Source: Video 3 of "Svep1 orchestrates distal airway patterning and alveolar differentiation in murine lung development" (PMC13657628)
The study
The authors examine lungs of mouse embryos homozygous for a Svep1 knockout allele (Svep1-/-), in the embryo and in organ culture, to learn what this gene does in lung development. Svep1 encodes an extracellular matrix protein; homozygous mutants were already known to die around birth.

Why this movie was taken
It belongs to a set of time-lapse recordings of airway branching in cultured lungs. Video 1 is a wild-type (Svep1+/+) explant; Videos 2 and 3 are Svep1-/- explants. This one is a Svep1-/- lung taken at embryonic day 12.5 and grown on a transwell insert in DMEM/F12 medium, with no added treatment mentioned. The view is a single greyscale panel, apparently transmitted light; no fluorescent marker is mentioned. The methods give one image every 10 min over 48 h on a Keyence microscope, which fits the roughly 286 distinct frames (each seems to be shown twice). No clock or scale bar is visible in the supplied first and last frames.

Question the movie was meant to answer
How do the airways of a lung lacking Svep1 branch over two days in culture?

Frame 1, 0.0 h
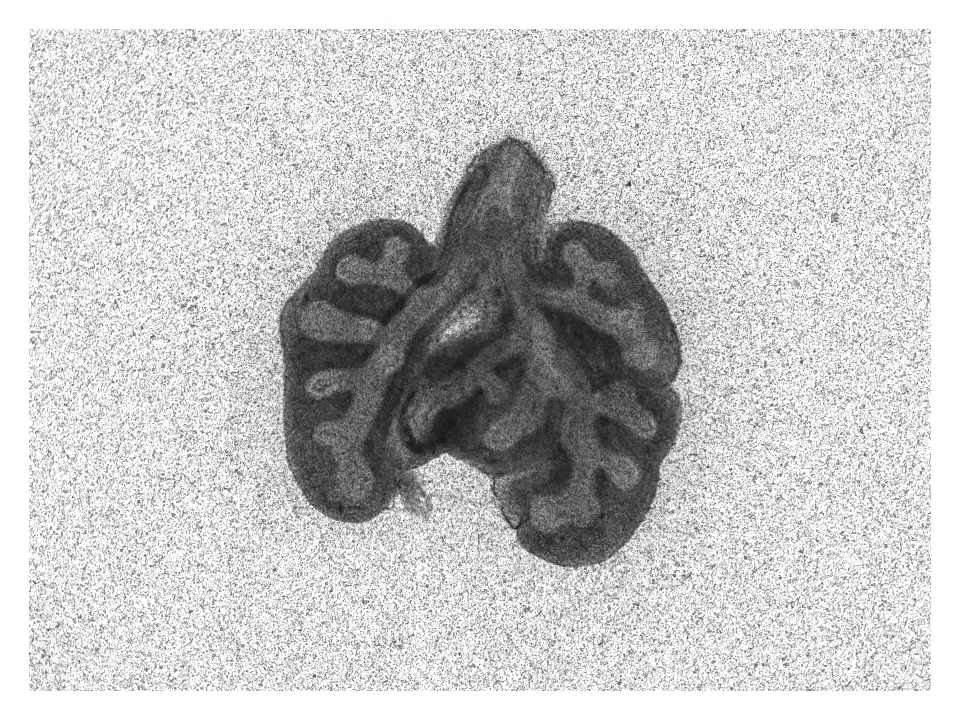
This is an embryonic mouse lung in its pseudoglandular stage, when branching epithelial tubes lay out the future airways inside a mesenchyme covered by mesothelium. Without a label, contrast comes from tissue density and thickness: the epithelial tubes and their lumens look pale, the packed mesenchyme dark. In normal lungs, mesenchymal FGF10 acts through epithelial FGFR2 to drive outgrowth of SOX9-positive tips, while SHH from the epithelium restrains Fgf10 and promotes smooth muscle differentiation around the stalks. Matrix and muscle help decide where a tip extends, buds sideways or splits. Svep1, an extracellular matrix protein that binds integrin α9β1, could influence this exchange; the culture asks how the tips behave without it, free of blood flow and the chest wall.

The mutant has already completed the early steps. The trachea divides into two main bronchi; the single left lobe carries a row of lateral branches, and the opposite side has several lobes, with the probable accessory lobe lying between. The left lobe's most cranial branch has forked, whereas those below remain mostly simple and blunt-ended, as expected if older branches subdivide first. Svep1 is therefore not needed for lobe formation or initial side branching, though this frame alone cannot show whether their pattern is normal.

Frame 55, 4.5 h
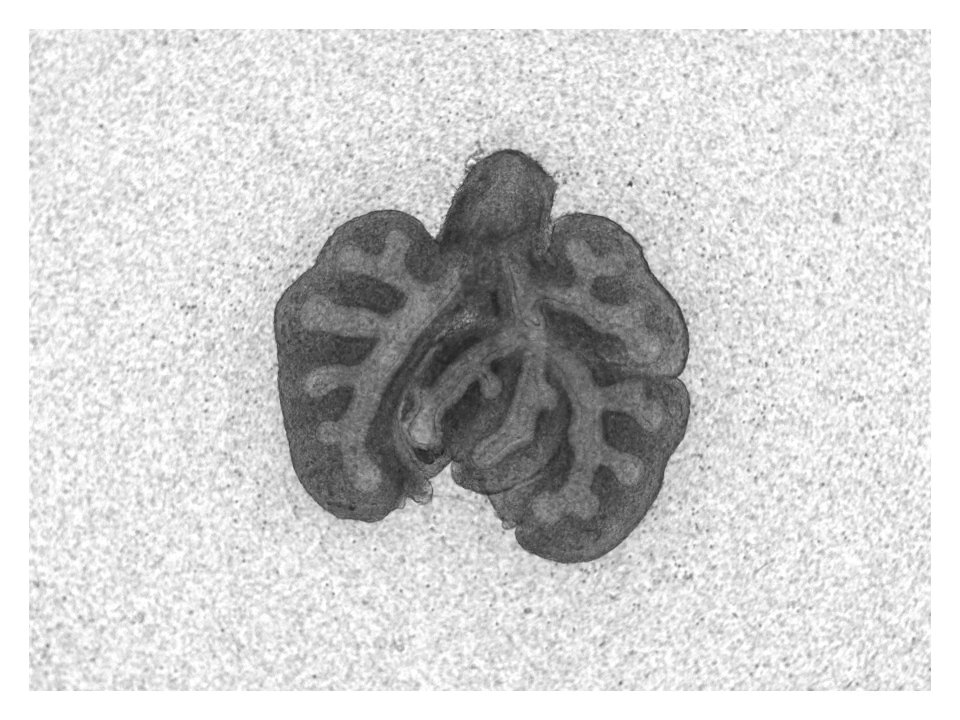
Over these hours the explant mainly settles onto the membrane rather than adding branches. The lobes spread by about 3% and the mesenchyme grows paler, as expected if surface tension and tissue weight thin the organ, though focus may add to this. The medial airways, first stacked against the caudal bronchus, come apart into separate tubes, mostly within the first two to three hours. That is too fast for new outgrowth, so they were probably already there. The one nearer the caudal bronchus now lies inside its own rounded mesothelial outline, so it probably serves a separate lobe. The gap beside the left bronchus closes, and the cut end of the trachea shortens and rounds, probably by contraction and healing of its wounded edge.

The epithelial tubes do not narrow together. The left main bronchus spreads by roughly a tenth, as flattening would predict, whereas the left lobe's second lateral branch slims by about 15%, perhaps through lost lumen fluid or a change in focus. General smooth muscle tightening is therefore not supported. The left lobe keeps the same set of lateral branches. The caudal lobe's terminal tip now shows clearer lobulation, which could be early splitting or better visibility. This interval therefore says little yet about a branching defect.

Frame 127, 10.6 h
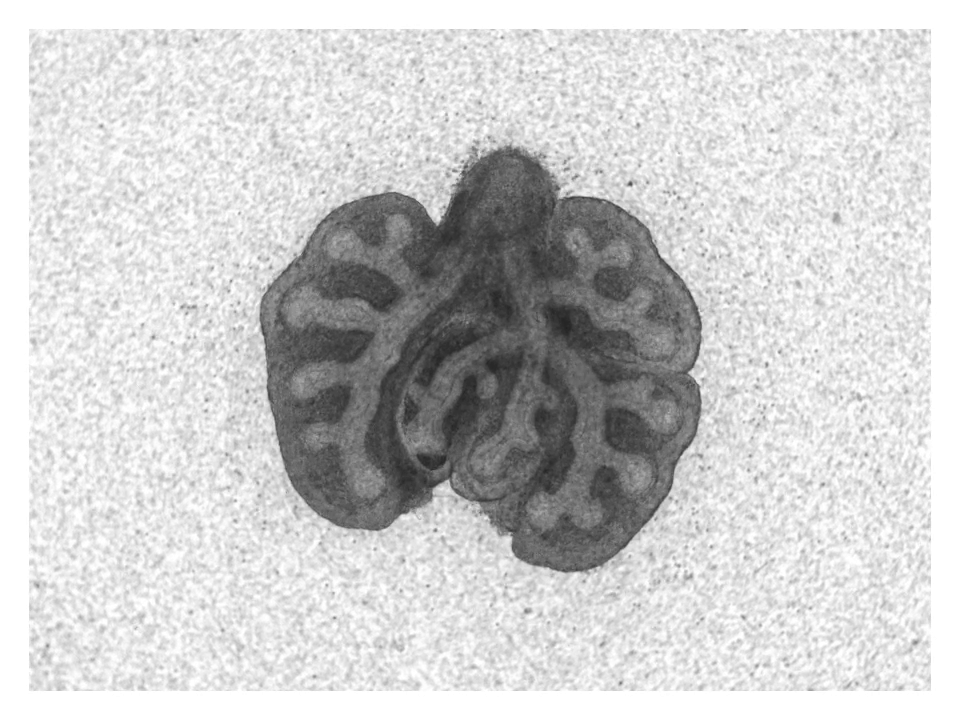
The mutant epithelium is now growing and branching, so Svep1 loss has not stopped tip outgrowth. The explant widens by roughly 6%, gradually rather than in a burst. In the left lobe, the second lateral tip swells and broadens close to the mesothelium, and the two below it become blunter, a shape that often precedes splitting. In the caudal lobe, the terminal tip resolves into distinct buds with a deepening cleft, so the earlier lobulation was probably real splitting. The right cranial lobe's lower branch raises a side bud, and the accessory lobe's tip broadens.

FGF10–FGFR2 signalling probably still drives proliferation and tip expansion here, while stiffer mesenchyme or matrix may hold back the clefts. The bronchi's wavier edges could be incipient buds or smooth muscle constriction. Around the cut trachea a loose fringe appears, probably mesenchymal cells migrating onto the membrane. Whether this branching is excessive or misplaced needs the wild-type comparison.

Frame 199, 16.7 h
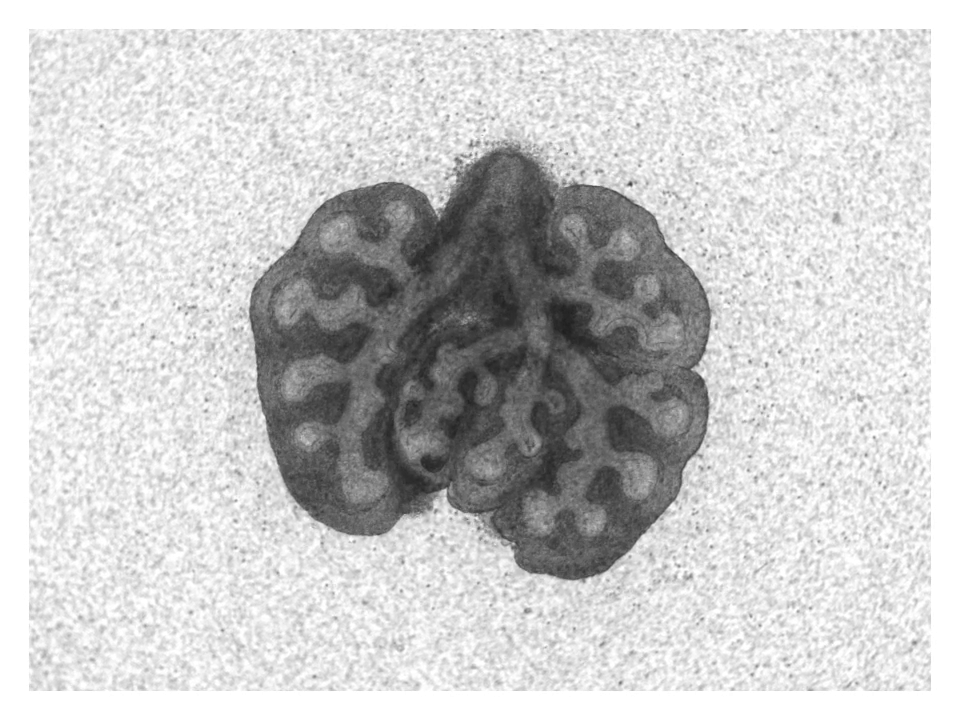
Branching now shifts toward budding along existing airways, while many tips swell. In the left lobe, the second lateral branch raises a knob on its cranial side from about 12.6 h, which grows steadily. The third and fourth tips, blunt earlier, round up but have not split. Small bulges along the left bronchus's medial edge persist and sharpen, favouring incipient buds over passing constrictions as the cause of the earlier waviness. The probable accessory lobe's tube becomes knobbly, and the neighbouring medial airway extends a narrow offshoot. The right cranial lobe's side bud becomes a distinct round tip, and the caudal buds separate further.

Rounder, paler ends beside narrower stalks suggest lumen fluid collecting at compliant tips while smooth muscle or matrix confines the stalks. New buds probably arise where local FGF10 signalling outweighs that restraint. Normal bronchi also bud in several rows, so Svep1 loss cannot yet be blamed for these positions.

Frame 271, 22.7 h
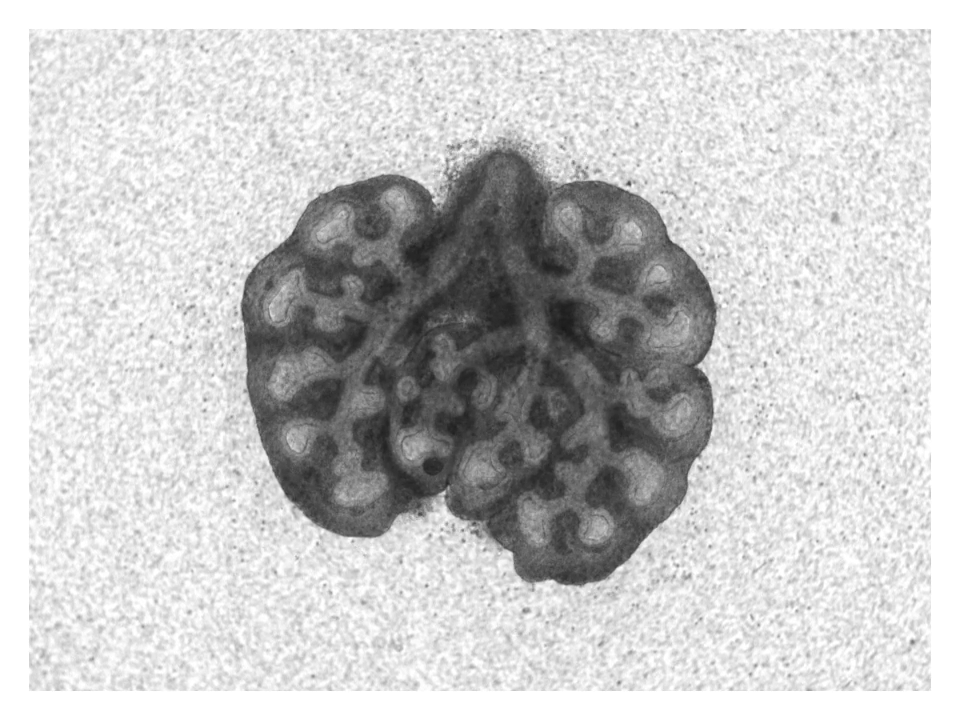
The mutant airway now turns incipient swellings into true side branches, with tips dilating while stalks narrow. On the left bronchus's medial edge, one bulge grows out steadily from about 18 h into a round-ended bud, confirming that at least this bulge was incipient branching. The second lateral branch's cranial knob gains a narrow neck, and a caudal bud sharpens opposite it. The probable accessory airway also rounds off buds, and its neighbour's offshoot becomes lobed. The third and fourth left tips enlarge without splitting, so lateral budding outpaces tip division here.

Fine contours inside many tips probably mark the apical surface around widening, fluid-filled lumens; chloride-driven secretion supplies such fluid in fetal lungs. Narrower stalks could reflect smooth muscle tone or epithelial thinning. The explant widens only about 3%, yet its mesothelial edge begins to scallop around expanding tips, suggesting that epithelium is filling space faster than the mesenchyme expands. Without Svep1, weaker matrix restraint could favour side buds, but that remains a guess.

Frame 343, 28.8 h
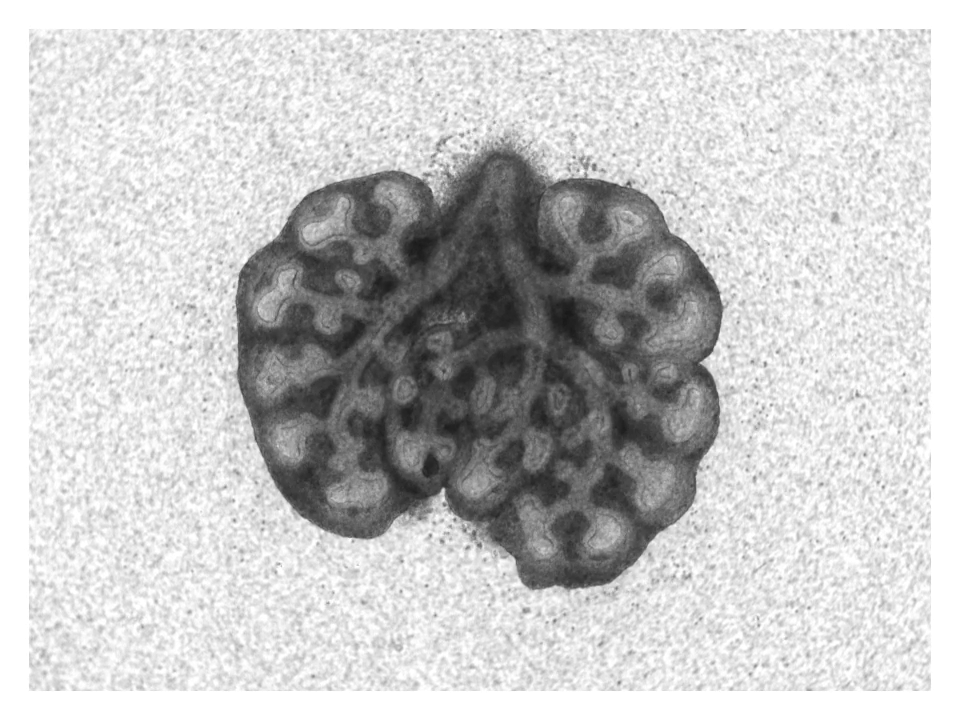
The mutant tips now shift from simple swelling toward flattening and splitting, so tip division begins to catch up with lateral budding. In the left lobe, the second lateral tip spreads beneath the mesothelium into a two-ended dumbbell, and the cranial branch's outer tip gains a second lobe. The third and fourth tips broaden without clear division, though the third branch raises a side bud on its cranial flank. Opposite, several tips become crescents around dense mesenchyme, and the most cranial lateral branch of the caudal lobe separates off a small round bud.

The second branch's cranial knob turns into a closed ring, resembling rings near the accessory airway. These are probably tubes seen end-on, so some growth runs toward or away from the viewer and a flat count would miss branches.

The explant widens only about 2.5%, while some notches between neighbouring tips deepen slightly, supporting the idea that epithelium outpaces mesenchymal expansion. Confinement may help flatten tips. Smooth muscle at the cleft has been proposed to shape splitting, but lungs lacking it in vivo were reported to bifurcate normally (reviewed in PMC7835514), so it need not be the cause here. The left bronchus shows a thin lumen line and does not dilate with the tips.

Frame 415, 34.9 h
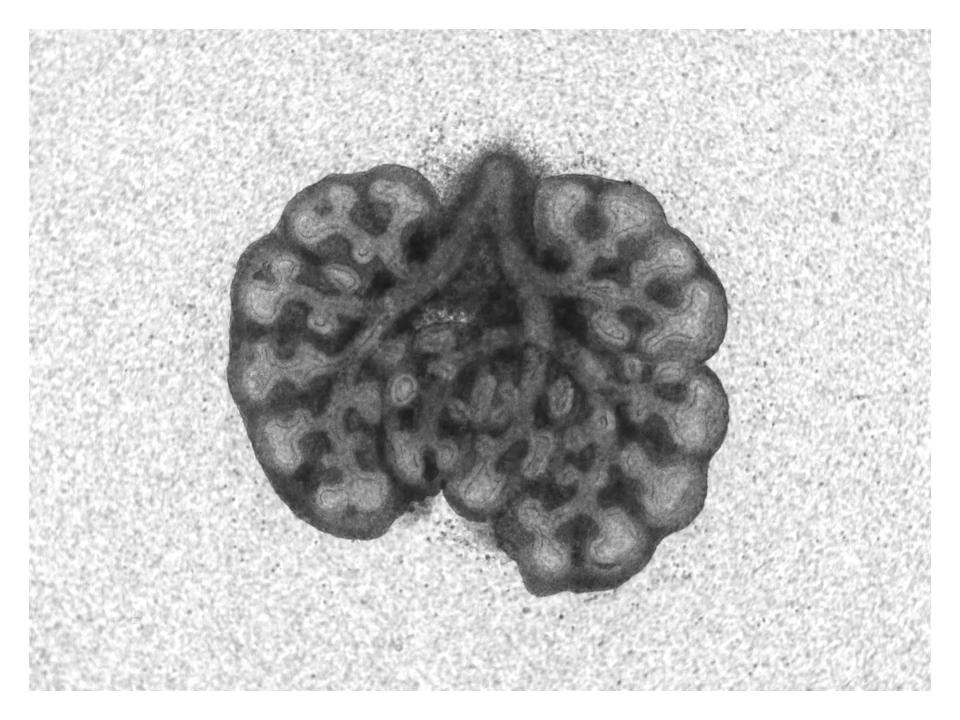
Tip division now takes over in the mutant's left lobe, where flattened ends become paired daughter buds. The second lateral tip's dumbbell gains a wedge of dense mesenchyme between its lobes, and the cranial branch's outer tip divides around a similar dark plug. Both clefts deepen gradually, as expected if the daughters keep growing while the cleft lags. Local smooth muscle or low proliferation could hold it back, but neither is visible here. The same branch's inner tip stretches into a bar with two ends, the third and fourth tips become angular and two-cornered, and the terminal tip turns heart-shaped, so they probably follow the same route later.

Opposite, many large tips mainly widen into broad crescents, so division is not synchronous across lobes. The end-on ring beside the left lobe's second branch stretches into an oval, as does one on the caudal lobe's most cranial branch, consistent with buds enlarging or tilting into view.

The explant widens about 3%, while epithelium increasingly crowds out the peripheral mesenchyme and the notches between tips deepen. Stalks remain narrow. Loss of Svep1 therefore does not prevent repeated splitting, though its effect on frequency or geometry needs the wild-type comparison.

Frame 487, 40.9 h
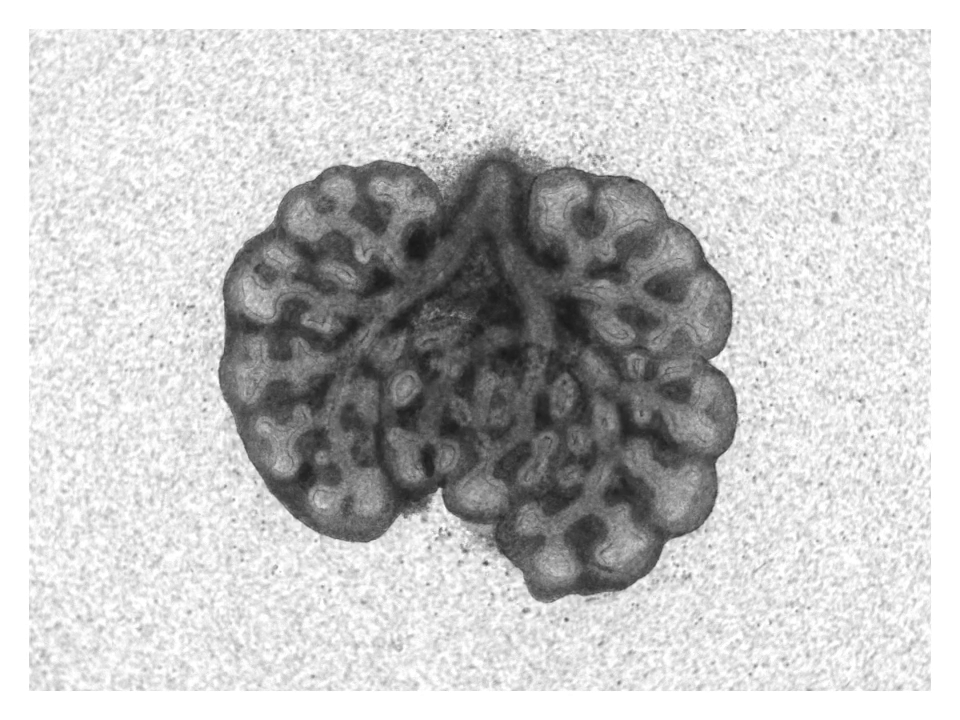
The mutant's left lobe now carries out the divisions its tip shapes foreshadowed, and one tip begins to divide three ways. The cranial branch's inner tip, a two-ended bar at 35 h, raises a middle prong by about 39 h and has three lobes by 40.9 h. A three-way split fits a flattened tip growing at its centre as well as its corners, for instance if a broad front keeps several growth centres instead of two, but no signal is visible here. In normal lungs trifurcation is far less common than bifurcation (PMC7835514). Elsewhere, the terminal tip's notch deepens until two rounded daughters stand apart, the fourth tip bends into two lobes around dense mesenchyme, and the third flares at its corners. The mesothelium now dips between the cranial daughters, as expected if each growing tip pushes its own patch of surface outward.

Opposite, the broad cranial-lobe crescent also resolves into three diverging arms, its lumen line branching with them. The caudal lobe's large lateral tip still mainly widens, but its stalk carries a growing shoulder bud. Small round profiles beside the caudal airway become distinct, probably new or enlarging buds seen end-on, so lateral budding persists alongside splitting.

The explant widens gradually by about 3%. Continued FGF10-driven growth probably sustains this without Svep1, while dense mesenchyme caught between daughters may hold clefts in place; the frames cannot separate muscle from packed cells.

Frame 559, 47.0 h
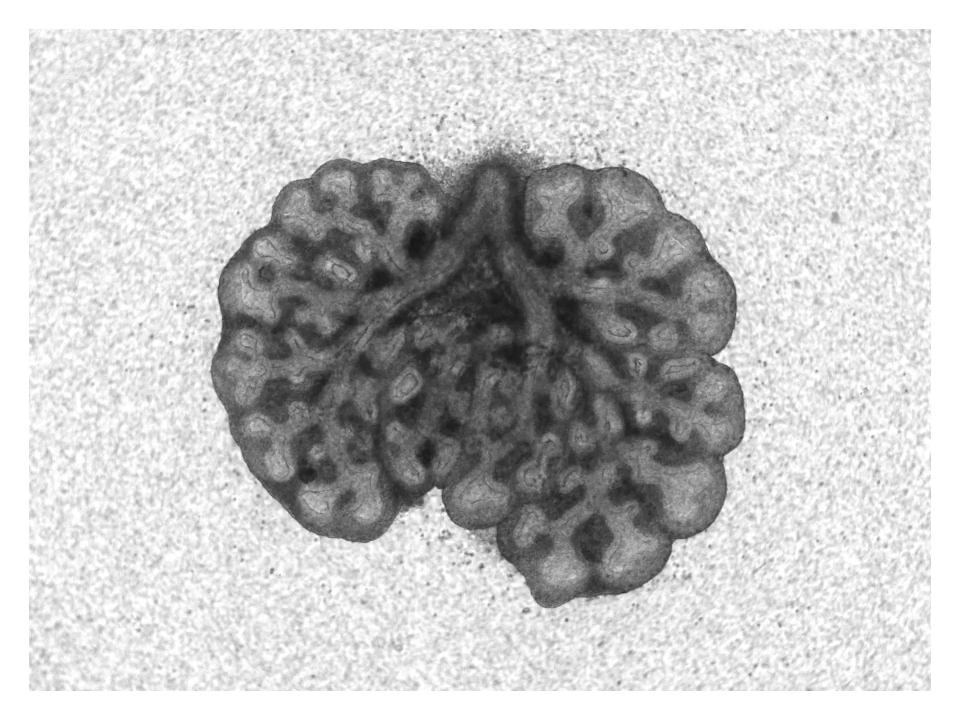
The mutant epithelium is still branching near the end of culture, and the three-way divisions now separate into distinct daughters. The left cranial branch's inner tip carries three rounded lobes with dense mesenchyme in both clefts. The right cranial lobe's three-armed crescent becomes a separate round bud plus two lobes around a small dark plug. The left lobe's third tip also divides, with a ring-like profile emerging at its cranial corner beside a broad middle and caudal part. Here one daughter may simply have turned toward the viewer.

The caudal lobe's most cranial branch subdivides its broad end: its lumen line branches, small side buds sharpen, and the enclosed mesenchyme shrinks. The right cranial lobe also raises a distinct round bud near its stalk. The caudal lobe's large lateral tip keeps ballooning without splitting, though buds grow from its neck, while its two terminal tips swell around a diamond of dense mesenchyme. Lumen pressure may inflate these tips faster than local cleft-forming cues divide them. A compact dark spot between the left lobe's fourth and terminal tips could be compressed mesenchyme or dying cells.

The explant widens about 3%. Sustained tip growth therefore does not require Svep1. Three-way splitting is a candidate mutant feature, but how often it occurs in wild type decides whether it is abnormal.

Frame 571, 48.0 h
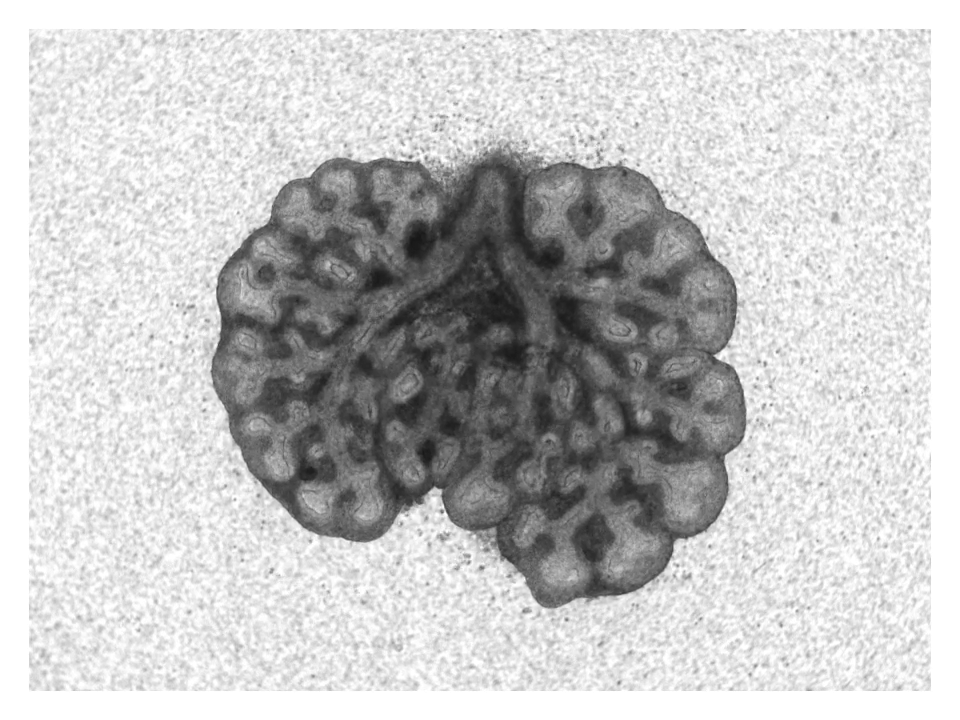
The mutant lung does not visibly change its branching pattern in this last hour. No new bud or cleft appears, the mesothelial outline stays put, and the caudal lobe's large lateral tip remains undivided. Earlier clefts here took many hours to form, so one quiet hour does not mean that growth has stopped. Lumen lines look slightly crisper in some tips, but by no more than focus could explain. Airway smooth muscle in cultured fetal lungs also contracts in brief waves, which images 10 min apart would largely miss. The compact dark spot in the left lobe persists, still without showing whether it is packed mesenchyme or dying cells.

Over two days, the Svep1-/- epithelium built a crowded tree from mostly simple branches, through side budding and then increasing tip division, including three-way splits late in culture. Svep1 is thus dispensable for making branches; whether it limits their number, placement or daughters per tip needs the wild-type explant.

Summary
In the pseudoglandular lung, growing epithelial tips are steered by mesenchymal signals, chiefly FGF10, while matrix and perhaps smooth muscle help shape clefts and stalks (known from other work; none is labelled here). This Svep1-/- lung began with lobes and mostly simple side branches already in place. Until about 4.5 h it mainly settled and flattened. By 10.6 h tips were broadening, and the caudal lobe's terminal tip had split. From about 12.6 to 23 h side budding led: the second left branch raised a knob, and the left bronchus grew a medial bud. From 28.8 h tips flattened, and by 34.9 to 40.9 h many left-lobe tips had split around dense mesenchyme. From about 39 h at least two tips, one in the left lobe and one in the right cranial lobe, divided into three. At 47 h lagging tips were still dividing; the last hour brought no new branches. The explant widened by just under a third, tips dilated more than stalks, and the mesothelium became scalloped as epithelium filled the periphery.

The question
Without Svep1, the airways branch vigorously and repeatedly, first mainly by side budding and then increasingly by tip splitting, including three-way splits at the lung's edge. The 0, 10.6, 28.8, 40.9 and 48 h frames show this sequence clearly, so the movie answers its descriptive question well, though overlapping and end-on tubes prevent a full branch count. It answers only partly what Svep1 does. The study's wild-type explant (Video 1) also passes from side budding to tip splitting, grows by a similar proportion and ends crowded and scalloped, so those features do not mark the mutant. The three-way splits are the better candidate: the legend of the sister mutant movie (Video 2) also names trifurcation as its main defect. Some wild-type tips become three-cornered too, so excess has to be counted, tip by tip, in several lungs per genotype.

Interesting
1. Single tips divide into three. The left cranial branch's inner tip goes from a two-ended bar at 35 h to three lobes by 41 h, and a right cranial tip opens into three arms. Svep1 loss may let a broad tip keep extra growth centres, or a side bud may follow a two-way split so closely that the two merge. I am confident of the shapes, not that they are excessive or what causes them. Tip lineages in matched wild-type and mutant lungs, with Fgf10, SOX9 and smooth muscle imaged together, would test it.

2. Epithelium fills the periphery, leaving thin rims and scallops by 40.9 h, while tips dilate more than stalks. Wild-type explants do much the same, so this probably reflects flattened culture, lumen pressure and normal growth more than weak mutant mesenchyme. I am fairly confident of that comparison, but it rests on few explants. EdU labelling by compartment, 3D volumes and blocked chloride secretion in both genotypes would separate the causes.

3. Neighbouring tips divide out of step: left-lobe tips split by 40.9 h, while the caudal lobe's large lateral tip balloons undivided to 48 h, budding only from its neck. A wild-type left-lobe tip in Video 1 likewise balloons undivided, so local cleft cues may vary normally, or a division may be hidden in depth. I am moderately sure. Light-sheet imaging with smooth muscle and Fgf10 reporters could tell.

